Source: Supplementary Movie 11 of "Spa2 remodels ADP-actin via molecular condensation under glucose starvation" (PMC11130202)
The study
The authors ask how actin is reorganised when budding yeast run short of energy, and whether Spa2, a scaffold protein of the polarisome at the bud tip, has a part in it. They combine live yeast imaging with tests of purified proteins.

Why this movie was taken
It is a cell-free test on preformed filaments, meant to mimic actin filaments that already exist when starvation begins. Filaments (0.1 µM) were made from ATP-actin monomer (rabbit muscle actin, 10% labelled with Oregon Green 488, 0.5% with biotin) and imaged by TIRF microscopy, which shows fluorescence close to the coverslip. White is labelled actin; Spa2 and cofilin are not visible. All four panels contain 50 nM Cof1 (yeast cofilin, an actin-depolymerising factor). Left to right: Cof1 alone, then with 500 nM Spa2(1-535), Spa2(281-535) or Spa2(1-281); numbers are the amino acids in each fragment. Residues 1-281 are predicted to be intrinsically disordered. Frames are 5 s apart; the printed clock (min:s) runs from 00:00 to 03:15. Scale bar 2 µm according to the movie description.

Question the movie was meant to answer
What happens to preformed actin filaments over time with Cof1, and does adding each Spa2 fragment make a difference?

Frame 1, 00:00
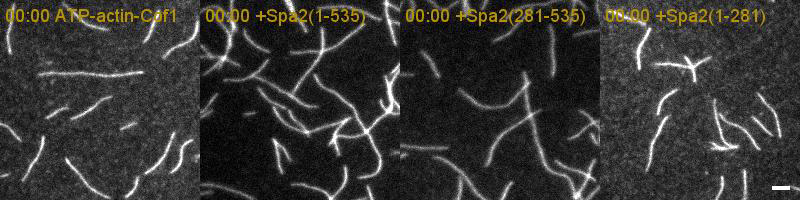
Each panel is a minimal version of actin turnover: preformed filaments facing Cof1, with no cell around them. An actin filament is a two-stranded polar polymer whose subunits hydrolyse bound ATP after assembly. In other work, cofilin binds the resulting ADP-subunits cooperatively, twists the filament and severs it, mostly at borders between decorated and bare stretches; pieces then lose subunits from their ends. At 0.1 µM actin, near the barbed-end critical concentration, little regrowth should offset this. The few biotinylated subunits probably tether filaments to the coverslip. The test is whether Spa2, in tenfold molar excess over Cof1, changes filament survival, and whether its disordered residues 1-281 or residues 281-535 are responsible.

Filaments are intact in all four conditions at the first time point. With Cof1 alone they lie mostly apart, one running unbroken for about 11.5 µm. With Spa2(1-535) they meet at junctions and merge into thicker, brighter segments, suggesting crosslinking or bundling, although chance overlap could contribute: this field holds roughly 1.6 to 1.9 times the filament length of the others, which start broadly alike. Spa2(281-535) filaments are long and mostly single, with some crossings. Spa2(1-281) filaments are shorter than these and include a star-shaped crossing and a small cluster, so contacts also occur without residues 281-535. Starting differences may reflect the field chosen, so loss must be judged against each panel's own start. The higher haze without residues 281-535 could be unassembled actin or just display scaling.

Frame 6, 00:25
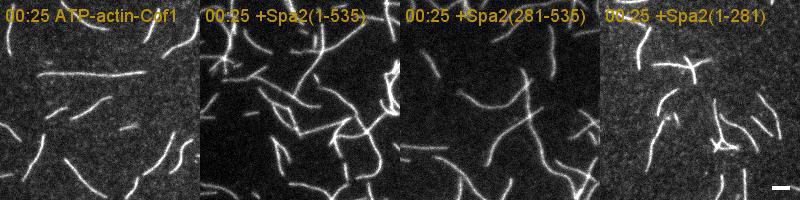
Severing has begun, but only in places. In the 25 s covered, Cof1-alone filaments keep their lengths, including the longest at about 11.5 µm, so neither breakage nor end loss is yet evident. This fits a lag while Cof1 builds up on filaments, though binding itself is unseen.

The first clear breaks come at about 20-25 s with Spa2(1-535) and Spa2(1-281). With Spa2(1-535), a filament snaps near its free end, at a bend, and short pieces appear elsewhere in the network. With Spa2(1-281), the upper tip of a long filament bends sharply at 00:20 and a gap opens behind it by 00:25. A separate piece about 1 µm long appears beside this tip in the same step. It adds filament signal rather than being subtracted from the tip, so it probably landed from solution, where other filaments must be breaking too. Internal gaps point to severing rather than gradual end depolymerisation. With Spa2(1-535) the cut pieces stay close by, probably held by tethers or crosslinks, and a thick bundle also splays and shifts, so its contacts are not rigid.

Spa2(281-535) filaments remain essentially intact. With so few breaks, and more filament exposed in the Spa2(1-535) field, no ranking of protection is justified yet.

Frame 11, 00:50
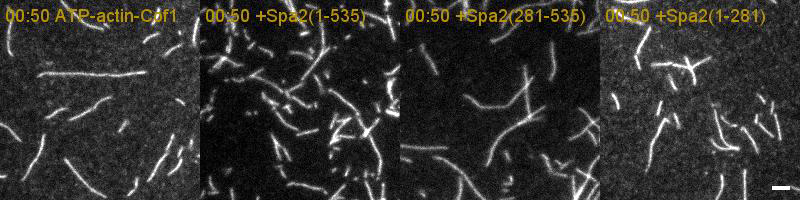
Severing has now spread to all four conditions, most heavily with Spa2(1-535): by 00:50 that field has about 17 more separate pieces than at the start, against one to six elsewhere, and the most per length of filament. Breaks build up from 00:25-00:30, when one arm of a Y-shaped junction and a long filament below it are already cut, and multiply by 00:40, when the other arm loses its middle while the stem survives. One filament's gap, open at 00:25-00:30, looks closed at 00:35 and is open again at 00:40, so cut ends can swing back into line before parting. A delay followed by accelerating breaks fits cooperative Cof1 binding, though binding is unseen. The thick bundle also thins and splits, so contacts do not prevent cutting. In other work, holding filaments against twisting speeds cofilin severing, whereas bundling by fascin slows the start of cofilin clusters (PMC10949937), so crosslinks could act either way here; a head start in Cof1 exposure is another explanation.

With Spa2(281-535), a stretch of several micrometres below a crossing vanishes within 5 s, too fast for subunit loss from ends, so it was probably cut free; nearby filaments fragment later. Spa2(1-281) filaments break into clustered pieces. Cof1 alone cuts filaments near the field's edge from about 00:35; its longest kinks near one end from 00:30 but is otherwise whole. No Spa2 fragment yet shows clear protection.

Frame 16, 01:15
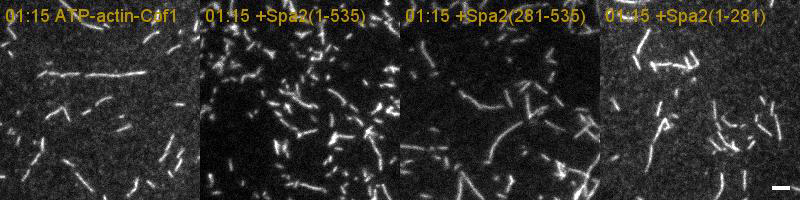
Severing now dominates in all four conditions, while much of the actin persists as short filaments, so cutting is outpacing subunit loss from the ends.

The Spa2(1-535) network comes apart furthest. A filament detaches beside a bright junction by 01:00, then breaks at further internal sites by 01:15, when most of a curved bundle arm also disappears within 5 s and leaves only its bright base. Junctions outlast the filaments between them. Spa2 may hold fragments together there, or several overlapping filaments may simply take longer to cut through.

With Spa2(281-535), filaments break around the crossing from about 01:00-01:05, yet one long curved filament survives. Spa2(1-281) filaments break more gradually, and one long piece folds at its upper end. Cof1 alone now cuts several mid-length filaments, and its longest is severed too: it thins near the middle at 01:10 and has a clear gap of about 0.5 µm at 01:15. In the same 5 s a rod nearby breaks, and a piece, probably from it, now meets the end of the next filament in a V. Severed ends can therefore meet at an angle without any Spa2, so such contacts alone are not a sign of Spa2 linking. Spa2(1-535) still shows no protection from severing. Whether its fragments resist later depolymerisation is a separate, open question.

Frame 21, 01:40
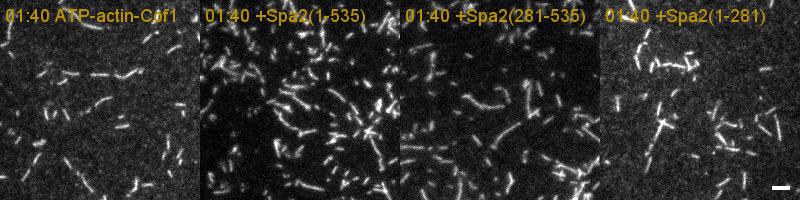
Severing catches up with the long survivors, and fragments begin to accumulate where residues 281-535 are present. With Cof1 alone, the gap in the longest filament widens to about 1 µm by 01:20, a second opens at 01:25, and the filament is a row of separate pieces by 01:40. Every filament long enough to offer many sites is being cut, so this filament's earlier survival was probably luck rather than resistance. The V formed by two Cof1-alone pieces holds to 01:30, then one arm is cut and the pieces stand apart at 01:40.

With Spa2(281-535), a straight filament stays whole to 01:25, then is several pieces by 01:30. These pivot nearby, and by 01:40 two touch; this could be chance contact, bundling or end-to-end rejoining. The long curved filament loses its lower part by 01:35. Meanwhile short pieces appear in areas that held no filament, and total filament signal rises about 15% above its start, so fragments are probably landing from solution. Spa2(1-281) filaments gain breaks, though several persist with little shortening.

With Spa2(1-535), filament signal dips about 10% by 01:20 and then begins to recover. Fragments shift and meet around a junction that looks star-like by 01:40. Retention or capture after severing now looks more plausible than protection from it: Cof1-alone signal has fallen by about a quarter, Spa2(1-281) by only about 5%.

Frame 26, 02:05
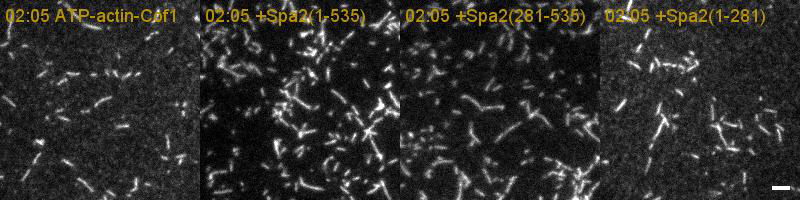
Cutting continues while the total amount of filament moves in opposite directions. With Cof1 alone, the former longest filament breaks into shorter dashes that mostly stay in line, mean piece length in the field falls from about 1.4 to 1.0 µm, and filament signal is down by over a third. Even so, the V-shaped pair re-forms at 01:45-01:55 before parting again by 02:05, so pieces can hinge without Spa2.

With Spa2(1-535), total signal is back to its starting level. Pieces pivot about shared ends into angular, changing outlines. Two segments line up into an apparently continuous rod by 01:55, which looks kinked at the join by 02:05, while neighbouring pieces gather into a bright clump. A bare reannealed filament should be stiff, so the kink favours a flexible link. Spa2 could supply it, but so could cofilin itself, since cofilin-decorated actin is more flexible (PMC9068697), and renewed cutting is also possible.

With Spa2(281-535), an arm above the crossing disappears by about 02:00, yet signal reaches about 1.3 times its start: short pieces keep appearing in formerly empty areas, and a dense branching cluster persists near the field's edge. This field began with little more filament than Cof1 alone, so starting density does not easily explain the gain. Spa2(1-281) keeps some touching pieces in their earlier arrangement, as tethered remnants would, and its signal has begun to fall.

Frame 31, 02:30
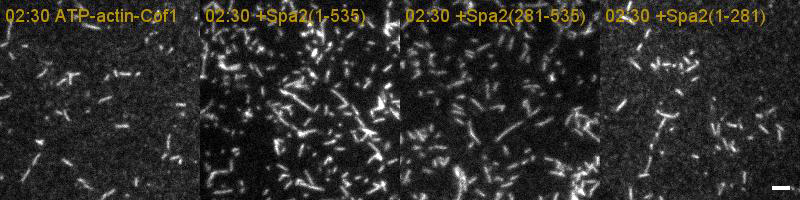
Few long filaments are left to cut, so the conditions now differ mainly in how many fragments stay at the surface. Filament signal has reached about 1.5 times its start with Spa2(281-535) and 1.1 times with Spa2(1-535), but fallen to about 0.6 with Cof1 alone and 0.7 with Spa2(1-281). With Cof1 alone, the in-line trail loses its middle by about 02:20; pieces probably detach or leave the thin imaged layer. Its hinged pair still re-forms briefly at 02:10 and 02:20-02:25.

With Spa2(1-535), contacts form and dissolve within seconds. A bent segment appears beside a short piece at 02:10, straightens into separate dashes by 02:20 and is gone by 02:25. Another piece meets the end of a straight rod at 02:25, making a hook that lasts to 02:30. The bright clump changes outline but persists. This could be weak, reversible linking, but single encounters need no Spa2 link.

With Spa2(281-535), a bent filament breaks up around 02:25, so cutting continues, while the dense cluster at the field's edge persists. Spa2(1-281) fragments largely keep their places, although the long filament gains gaps and its upper end swings sideways. At its lower end a new piece lands at 02:10, meets the filament's tip by 02:15 and is held as a hook to 02:30, so lasting end contact also occurs without residues 281-535.

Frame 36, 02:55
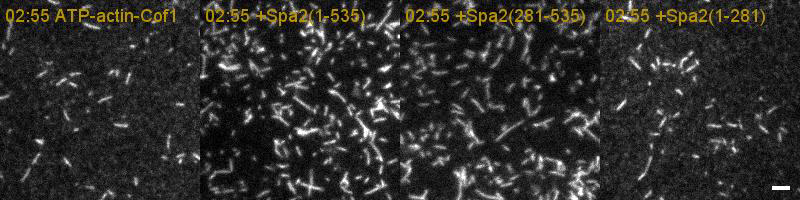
Fragments meet, pivot and part in a crowded Spa2(1-535) field, while Cof1 goes on cutting what remains. The hook seen at 02:30 did not simply let go: its short arm swings outward by 02:35 and lies in line with the rod by 02:40, then parts from it by 02:50 and turns separately. Swinging about a shared end fits a flexible, reversible joint better than a stiff reannealed one, although renewed severing could explain the parting. Nearby, loose pieces draw into a bright star at another rod's end by 02:40, and this outlasts the single contact, as expected if many weak contacts add up.

The same kind of joint forms with Spa2(1-281). The piece hooked onto the long filament's lower tip stays attached to 02:45, swings into line by 02:50 and then looks like one smooth curved rod. End-to-end joining thus needs no residues 281-535, and Spa2 need not be the link. This filament's upper end breaks up by 02:35.

With Spa2(281-535), short pieces touch in branched chains near the field's edge and one straight filament survives, while the field keeps filling: its filament signal is now about 1.7 times its start, against about half with Cof1 alone. Cof1-alone pieces thin out further, with a few small touching pairs but no dense clusters.

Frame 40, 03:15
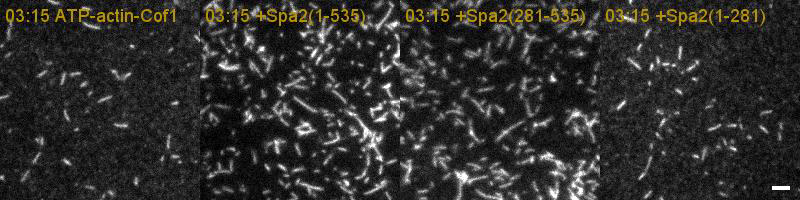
Severed actin stays at or reaches the surface in two conditions and drains away in the others. By 03:15, filament signal is about 1.8 times its start with Spa2(281-535) and 1.2 times with Spa2(1-535), but about 0.4 with Cof1 alone and 0.5 with Spa2(1-281). Fading of the label explains part of the losses: filament length falls by about half with Cof1 alone but by only about a quarter with Spa2(1-281).

With Spa2(1-535), two short pieces joined at one end are folded together at 02:55, open into a V by 03:00, close by 03:10 and reopen by 03:15. The neighbouring star opens into an angular ring, and pieces around the bright junction pack along the rod at 03:10, then splay again. By 03:15 a segment above lines up with the rod, closing their gap; end-to-end rejoining cannot be excluded. These movements show flexible joints, but Cof1-alone pieces also form Vs and the Spa2(1-281) piece remains joined in line, so they do not identify Spa2 as the link. At this crowding, randomly placed pieces would touch about as often.

Spa2(281-535) keeps dense, shifting clusters and one straight filament. Overall, Cof1 severs filaments in every condition, and no fragment clearly prevents this. Residues 281-535 probably suffice to keep or gather fragments at the surface; whether they link them is less certain.

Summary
Cof1 severs preformed filaments, and what happens next depends on the Spa2 fragment present. Filaments are intact at 00:00. The first clear breaks come at 00:20-00:25 with Spa2(1-535) and Spa2(1-281), and all conditions are breaking by 00:50. The lag and the internal breaks fit cooperative cofilin binding known from other work, although binding is unseen here. The longest Cof1-alone filament opens a gap by 01:15 and is a row of pieces by 01:40.

Outcomes then diverge. By 03:15 filament signal falls to about 0.4 of its start with Cof1 alone and 0.5 with Spa2(1-281), partly through fading of the label; filament length falls by about half and a quarter. With Spa2(281-535), signal rises from about 01:20 to 1.8 times its start; with Spa2(1-535), it dips by about a tenth, then climbs to 1.2 times. Both fill areas that held no filament at 00:00. Fragments probably arrive from solution and are captured. Pieces also hinge, cluster and line up, but similar hinged pairs form with Cof1 alone (01:15-02:25) and a lasting end join forms with Spa2(1-281) (02:15-03:15), so these movements do not by themselves show Spa2 linking.

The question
The movie answers partly. Cof1 cuts filaments in every condition (00:50, 01:40), and no Spa2 fragment prevents it; Spa2(1-535) filaments even break early and extensively, also per length of filament. Spa2 does appear to change what follows. By 02:30 and 03:15, Spa2(1-535) and Spa2(281-535) fields hold more filament than at the start, whereas Cof1-alone and Spa2(1-281) fields hold less. Spa2(1-535) began with roughly 1.6 to 1.9 times the filament of the others, but Spa2(281-535) began close to Cof1 alone, so density does not easily explain its gain. Residues 281-535 therefore probably suffice for retaining or gathering fragments at the surface; the disordered residues 1-281 alone do not raise the total. The movie cannot separate capture, bundling, end-to-end rejoining and regrowth, and it shows one field per condition, with no Spa2-without-Cof1 control.

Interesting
First, fragments populate initially bare areas with Spa2(281-535) from about 01:20 to 03:15. Isolated newcomers measure about 0.8 µm when first seen and show no sustained lengthening over the next 20 s, which favours capture over growth. However, in another movie of this study, without Cof1, the two fragments containing residues 281-535 give more filaments from ADP-actin, so assembly remains possible. I am fairly sure of the gain, less of its source. Adding differently labelled, pre-severed fragments would test capture, and labelled monomer would test regrowth.

Second, end joints occur with and without residues 281-535: Spa2(1-535) fragments line up along a rod by 03:15, and a Spa2(1-281) piece hooks onto a filament tip at 02:15 and lies in line from 02:50. Cofilin-decorated actin is more flexible (PMC9068697), so Cof1 might supply the hinge, and cut ends might anneal unaided; I am unsure that any join is continuous. Two-colour fragments, followed by dilution or gentle flow, could distinguish annealing from overlap.

Third, Spa2(1-535) filaments meet in thick segments at 00:00 and fragment heavily by 00:50, earlier than the mostly single Spa2(281-535) filaments. Restrained twist can speed cofilin severing, whereas fascin bundling slows it (PMC10949937). In another movie of this study, thick ADP-actin bundles made with tenfold more Spa2(1-535) survive Cof1 for over 11 min, so the degree of bundling may decide the outcome. Confidence is low, since Cof1 timing and density may differ. Labelled Cof1, matched densities, a Spa2 titration and simultaneous flow-in would test this.

